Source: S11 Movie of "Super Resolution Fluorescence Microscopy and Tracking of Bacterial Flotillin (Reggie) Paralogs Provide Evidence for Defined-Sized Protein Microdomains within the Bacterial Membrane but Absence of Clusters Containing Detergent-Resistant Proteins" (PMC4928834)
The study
The authors use super-resolution microscopy, time-lapse imaging and tracking in live Bacillus subtilis to examine the size, position and movement of assemblies of membrane proteins, especially the two flotillin paralogs FloA and FloT.

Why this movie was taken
It is one of a set of dual-colour time lapses of pairs of membrane proteins. Live, late-exponential rod-shaped cells, immobilised under an agarose pad, express FloA-CFP from the ectopic amy locus and FloT-YFP. Each fluorescent focus marks an assembly of one of the tagged proteins. It is a single panel: red and green fluorescence overlaid on a grey transmitted-light image that shows the cell outlines. The caption does not say which colour is which protein, so this is unsure. Frames are 200 ms apart (10 frames), played at 6 frames per second. No clock or scale bar is visible in the frames supplied; the paper gives cells as about 1 µm wide and 2 to 4 µm long.

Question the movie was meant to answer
How are the foci of the two proteins positioned relative to each other, and how do those positions compare from frame to frame?

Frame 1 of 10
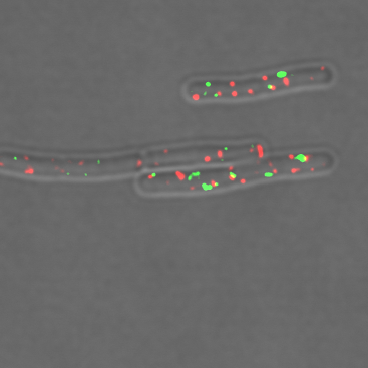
These Bacillus subtilis rods carry two paralogous flotillins, FloA and FloT, which anchor to the inner face of the plasma membrane and oligomerise into assemblies. In other work, flotillins keep the membrane fluid and support cell wall synthesis, secretion and signalling, although reports differ on whether cells lacking both lose their normal shape (PMC7360373). The open question is whether the paralogs build one shared platform or separate ones; one earlier study reported that they colocalise in a subset of foci (PMC4409396). If they share a stable scaffold, their foci should coincide and travel together over the 200 ms steps; if they are independent, they should meet only by chance and separate again.

At the start, the two proteins occupy mostly different membrane sites. Foci of both are scattered along the cell bodies, and only a few pairs partly overlap, mainly in the lower rod, while several others sit side by side. Because a focus is blurred to roughly 250 nm, overlap shows proximity, not a joint complex. One flotillin forms more numerous, mostly compact foci, about 35 against 19; the other includes some large irregular patches that may be several neighbouring assemblies. Published averages of 13 FloA and 6 FloT foci per cell (PMC4409396) suggest that the more numerous one is FloA, though this is a guess. Assembly number and brightness also vary between cells, with the left-hand filament showing mostly faint foci. One still image cannot reveal movement.

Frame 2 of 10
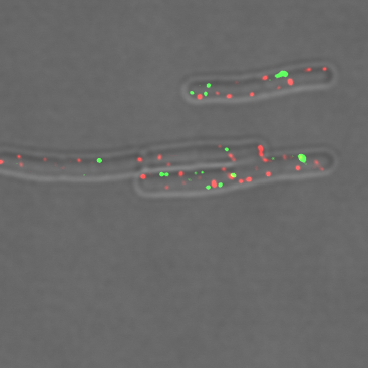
Most of the close pairings between the two flotillins do not last 200 ms, which favours separate assemblies over one stable shared scaffold. In the lower rod, the pair near the pole beside the filament gives way to well-separated foci, and a mid-cell overlap resolves into neighbours with a gap between them. In the upper rod, the overlapping pair is no longer recognisable. One mid-cell overlap in the lower rod persists, so lasting proximity at a few sites remains possible. The large patch near that rod's far pole also still overlaps partner signal, but now on its opposite side, so this may be a different partner focus or one that has moved across the patch.

The cell outlines hold still, so the assemblies themselves are rearranging, probably by diffusion in the fluid membrane. Mobility is uneven: the large patch in the upper rod nearly keeps its place, whereas a large patch in the lower rod shrinks to a compact focus. That could mean dispersal of clustered assemblies, or movement around the curved membrane out of focus. With such large changes per step, individual foci cannot be matched with certainty.

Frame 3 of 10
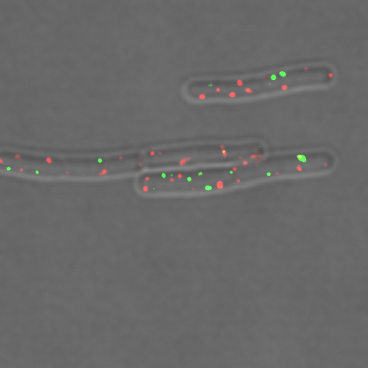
The two flotillins meet briefly and part again, as expected if each builds its own mobile assemblies. The mid-cell overlap in the lower rod that survived the last step is now two small foci side by side. A new overlap appears in the cell at the filament's end, probably a chance encounter. In the lower rod, a site held by one paralog is now occupied by the other, so position alone does not reserve membrane for either protein. The exception is the large patch near the lower rod's far pole, which stays put and still partly overlaps its partner's signal.

The upper rod's irregular patch resolves into two foci, one at the old position, supporting the idea that it was several neighbouring assemblies. Some foci of the more numerous paralog hardly move, while others smear into streaks in the filament's end cell, probably from fast diffusion during exposure. Several foci near the upper rod's other pole are lost, perhaps out of focus.

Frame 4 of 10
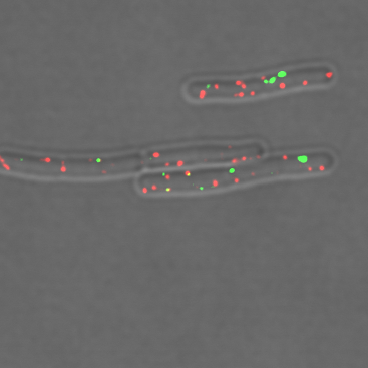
The last pairing that looked durable now breaks, which further weakens the idea of a shared flotillin scaffold. Near the lower rod's far pole, the large patch of one paralog stays in place, but its partner's overlapping signal is gone, so the patch does not hold the other protein. The overlap in the filament's end cell also disappears after a single frame. Two small new overlaps form in the half of the lower rod beside the filament, and in the filament a faint partner signal reaches the edge of a rarer-paralog focus that has kept its place. The paralogs can therefore still come close, as expected of independent assemblies crossing a crowded membrane.

Mobility seems to depend partly on size. The larger assemblies of both proteins, including the upper rod's pair, barely shift, while many smaller foci cannot be matched between frames. Bigger oligomers may diffuse more slowly or be held in place, but the small, nearly still focus in the filament does not fit that rule. A third focus joins the upper rod's pair, perhaps the faint neighbour seen earlier returning to focus rather than a split. In the filament's end cell, smeared signal gives way to compact foci, consistent with slower motion during this exposure.

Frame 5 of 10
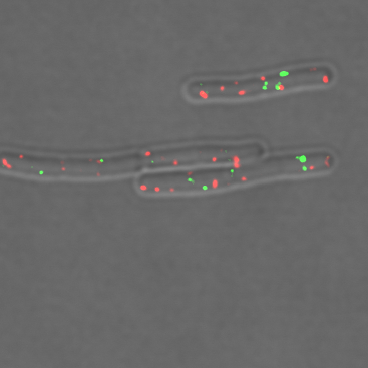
Contacts between the flotillins keep turning over. Both small overlaps in the lower rod have gone after one frame: at one, the two signals now sit apart, and at the other only a weak focus of the more numerous paralog remains. The filament is an exception, where faint partner signal still touches the small rarer-paralog focus for a second frame. A new contact forms in the upper rod, where a focus of the rarer paralog partly overlaps a partner focus that has hardly moved. It may have come from the assembly no longer seen beside the large patch, though a jump this large within one step cannot be followed with certainty.

If so, size does not fully set mobility, since one member of the upper rod's large, barely moving pair did not stay put. The largest patches in both rods do hold position. A separate focus of the same paralog now lies beside the lower rod's patch, perhaps split off or returned to focus; it neighbours a partner focus without overlapping. Fewer foci of the common paralog are visible in the upper rod, through merging, defocus or bleaching.

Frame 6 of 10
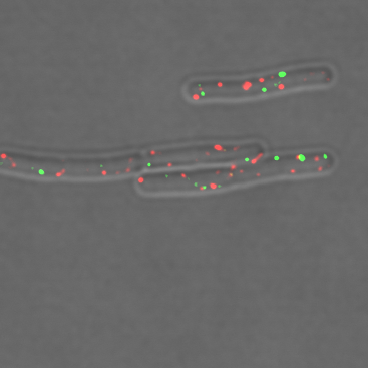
A nearly still assembly of one flotillin can lose its neighbour from the other without moving itself, so the two are not physically tied. In the upper rod, the common paralog's focus stays put while the rarer paralog's overlapping focus fades to faint specks, so that contact lasted one frame. New partial overlaps form in the lower rod: a common-paralog focus now touches the edge of the large, stationary patch, and another touches a small focus of the rarer paralog that has hardly moved. Renewed contact at the large patch could be another chance visit, though a weak local preference cannot be excluded.

Within the common paralog, a bright and a faint focus midway along the upper rod give way to one larger patch, perhaps through crowding or merging, while its bright focus at the far pole nearly vanishes. A rarer-paralog focus newly appears near the lower rod's far pole, and another brightens near a pole of the upper rod where only faint specks lay before. Assemblies therefore probably diffuse in or return to focus, and bleaching alone cannot explain the turnover. The common paralog's streak near the filament tip again suggests rapid motion during exposure.

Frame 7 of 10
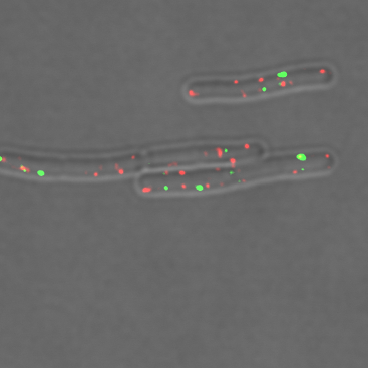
The common paralog's assemblies seem to crowd together and disperse rather than fuse for good. The larger patch midway along the upper rod is gone after one step, leaving a separate small focus and a faint streak, so last note's possible merger now looks more like brief crowding, though loss of focus could also explain it.

Contacts between the flotillins mostly turn over again. The lower rod's small overlapping pair separates, while the rarer paralog forms a larger patch there, perhaps by gathering its neighbouring foci. At that rod's far pole, a common-paralog focus occupies nearly the same site the rarer one just held. New partial overlaps appear in the filament and the upper rod.

The exception is the lower rod's stationary patch, which still overlaps partner signal, now inside its outline rather than at its edge. That keeps a weak local preference possible, but the earlier separations there argue against obligatory co-assembly. The two most prominent rarer-paralog patches hold position while smaller foci turn over, so mobility remains uneven.

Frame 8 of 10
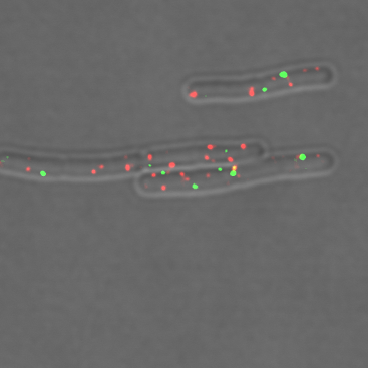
The stationary patch near the lower rod's far pole keeps a weakened contact with its partner: the common paralog's signal is no longer inside its outline, but dimmer signal still touches its edge. The contact is therefore not clearly broken, and a slow encounter, repeated visits or a weak local preference could all explain it. The partial overlaps in the filament and upper rod do end, each after one frame.

The clearest new overlap lies in the lower rod, close to its contact with the filament's end cell, beside a rarer-paralog focus that brightened almost in place. Blur across the touching cells means the two signals may not even share a membrane. Nearer the opposite pole, a common-paralog focus occupies almost the site the rarer one just held.

The common paralog's elongated patch in the filament's end cell gives way to two separate foci, while another elongated patch appears in the upper rod, consistent with transient crowding. Several rarer-paralog foci barely move, including a small one in the upper rod, so size alone does not set mobility.

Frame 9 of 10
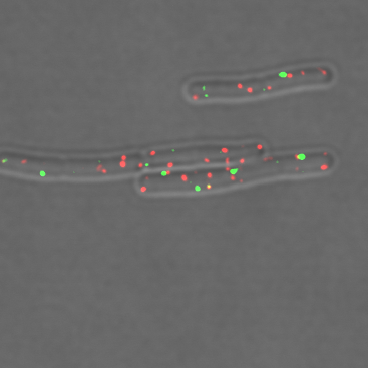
The steadiest assemblies in these cells are a few prominent patches of the rarer flotillin, which hold position or shift only slightly in all three cell bodies. Outside the three steadiest patches, about 30% of foci of either paralog have a like focus at nearly the same place 200 ms later, so the contrast may reflect a few slowed or tethered assemblies, not a general difference between the proteins.

Most contacts turn over as partners come and go. The bright overlap near the filament's end cell is lost, yet the rarer patch beside it remains, with separate partner foci around it. A new compact overlap forms near the lower rod's free long side. Common-paralog foci now touch the edges of several rarer patches: partner signal brightens again at the stationary patch near the far pole, another focus abuts the stationary patch in the upper rod, and a third touches a patch in the half of the lower rod beside the filament. Contact is therefore not special to one patch, and a weak local preference at the far pole stays open.

In the upper rod, the common paralog's elongated patch gives way to two foci, consistent with transient crowding. A rarer-paralog focus there dims in place, perhaps through disassembly, defocus or bleaching.

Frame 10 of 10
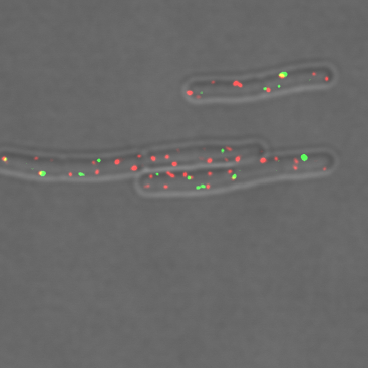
Over these last 200 ms the two flotillins come into contact more than at any earlier step, with partner signal covering about 19% of the rarer paralog's area against 2–12% before. A common-paralog focus that abutted the upper rod's stationary patch is now replaced by signal overlapping that patch, probably the same focus moved inward, and another overlaps the filament's stationary patch. An overlap near the filament's cut end lasts a second frame. Meanwhile the far-pole patch loses its edge contact. Encounters therefore are not special to one patch, and one crowded frame does not show joining.

The compact overlap on the lower rod's free side comes apart: the common paralog's focus stays almost in place, while the rarer paralog now forms a touching pair beside it, perhaps because its focus drifted to a neighbour. The rarer paralog's large focus near the filament's end cell gives way to a smaller one a short distance away that overlaps partner signal at its edge, so even large assemblies can move or break up. The biggest patches still hold, perhaps tethered or slowed. In the upper rod, the common paralog's pair gives way to one elongated patch, probably brief crowding again. Across 1.8 s, no clear pairing stays joined throughout, which argues against a stable shared scaffold.

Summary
FloA and FloT anchor to the inner face of the plasma membrane and oligomerise into assemblies that can move within it. Over 1.8 s the cells hold still while the assemblies rearrange. At 0 s the paralogs occupy mostly different sites, with a few partial overlaps. Most of these are gone by 0.2 s, and by 0.6 s the last durable-looking one, at the lower rod's far-pole patch, has broken. New contacts keep forming, usually for one frame and sometimes two. At the far-pole patch, partner signal returns from 1.0 to 1.6 s, weakest at 1.4 s, and is gone at 1.8 s, when overlap elsewhere is at its highest.

The largest rarer-paralog patches in the upper and lower rods hold position throughout. One in the filament stays from 0.8 s and grows more prominent from 1.0 s. Outside these three patches, the two paralogs turn over at similar rates: about a quarter of foci have a like focus at nearly the same place in the next frame. Some common-paralog foci also linger, including one in the middle of the lower rod for about 1 s. Other foci move, vanish or reappear, probably through diffusion, movement out of focus or dimming below the display cutoff. The common paralog also forms patches that soon separate, suggesting transient crowding.

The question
The two flotillins mostly sit apart, with occasional partial overlaps that usually last one 200 ms frame. Frame 1 shows the mixture of separate and touching foci. Frames 2, 4, 6, 8 and 10 show contacts breaking, often while one partner stays put, and frames 3, 5, 9 and 10 show new ones. Overall, partner signal covers about 8% of the rarer paralog's area. Sliding the foci to random places along the same cells gives about 6% (95% range 4–9%), so the overlap is close to chance. Mainly separate assemblies meeting by chance fit best. An earlier study with different tags, in stationary phase, reported colocalisation in a subset of foci (PMC4409396).

The movie answers clearly that pairings change, but cannot exclude a small shared fraction. Blur, few cells, uncertain tracking and colour assignment limit it. The companion single-protein movies show denser foci for FloA and sparser, longer-lasting foci for FloT, which supports the common paralog being FloA without proving it. If the channels were recorded one after the other, motion between exposures could also separate true partners.

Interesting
1. Three rarer-paralog patches stay nearly still while neighbouring foci turn over. They could be tethered to wall-synthesis machinery, or be slow because of size. Size alone is doubtful, since other foci of similar size did not last noticeably better than middle-sized ones. I am fairly sure of the stillness, unsure of the cause. Tracking mobility against focus brightness, before and after wall removal or wall-synthesis inhibitors, would help separate these.

2. Partner signal touches the lower rod's far-pole patch in seven of ten frames (1–3 and 6–9). About four would be expected for a patch of that size placed at random in this rod, so weak attraction, a shared lipid environment or chance all remain possible; the frames are not independent. Confidence is low, from one patch. Comparing contact frequency and duration with randomised positions in many cells, using simultaneous two-channel imaging, would test it.

3. A common-paralog focus lies within about one cell width of the same pole of the upper rod in all ten frames, although it shifts about. An equal stretch near mid-cell is also occupied in every frame, so this need not mean polar retention: one assembly may linger there, or different foci may pass through. Confidence is low. Faster tracking and polar residence times across many cells would tell.

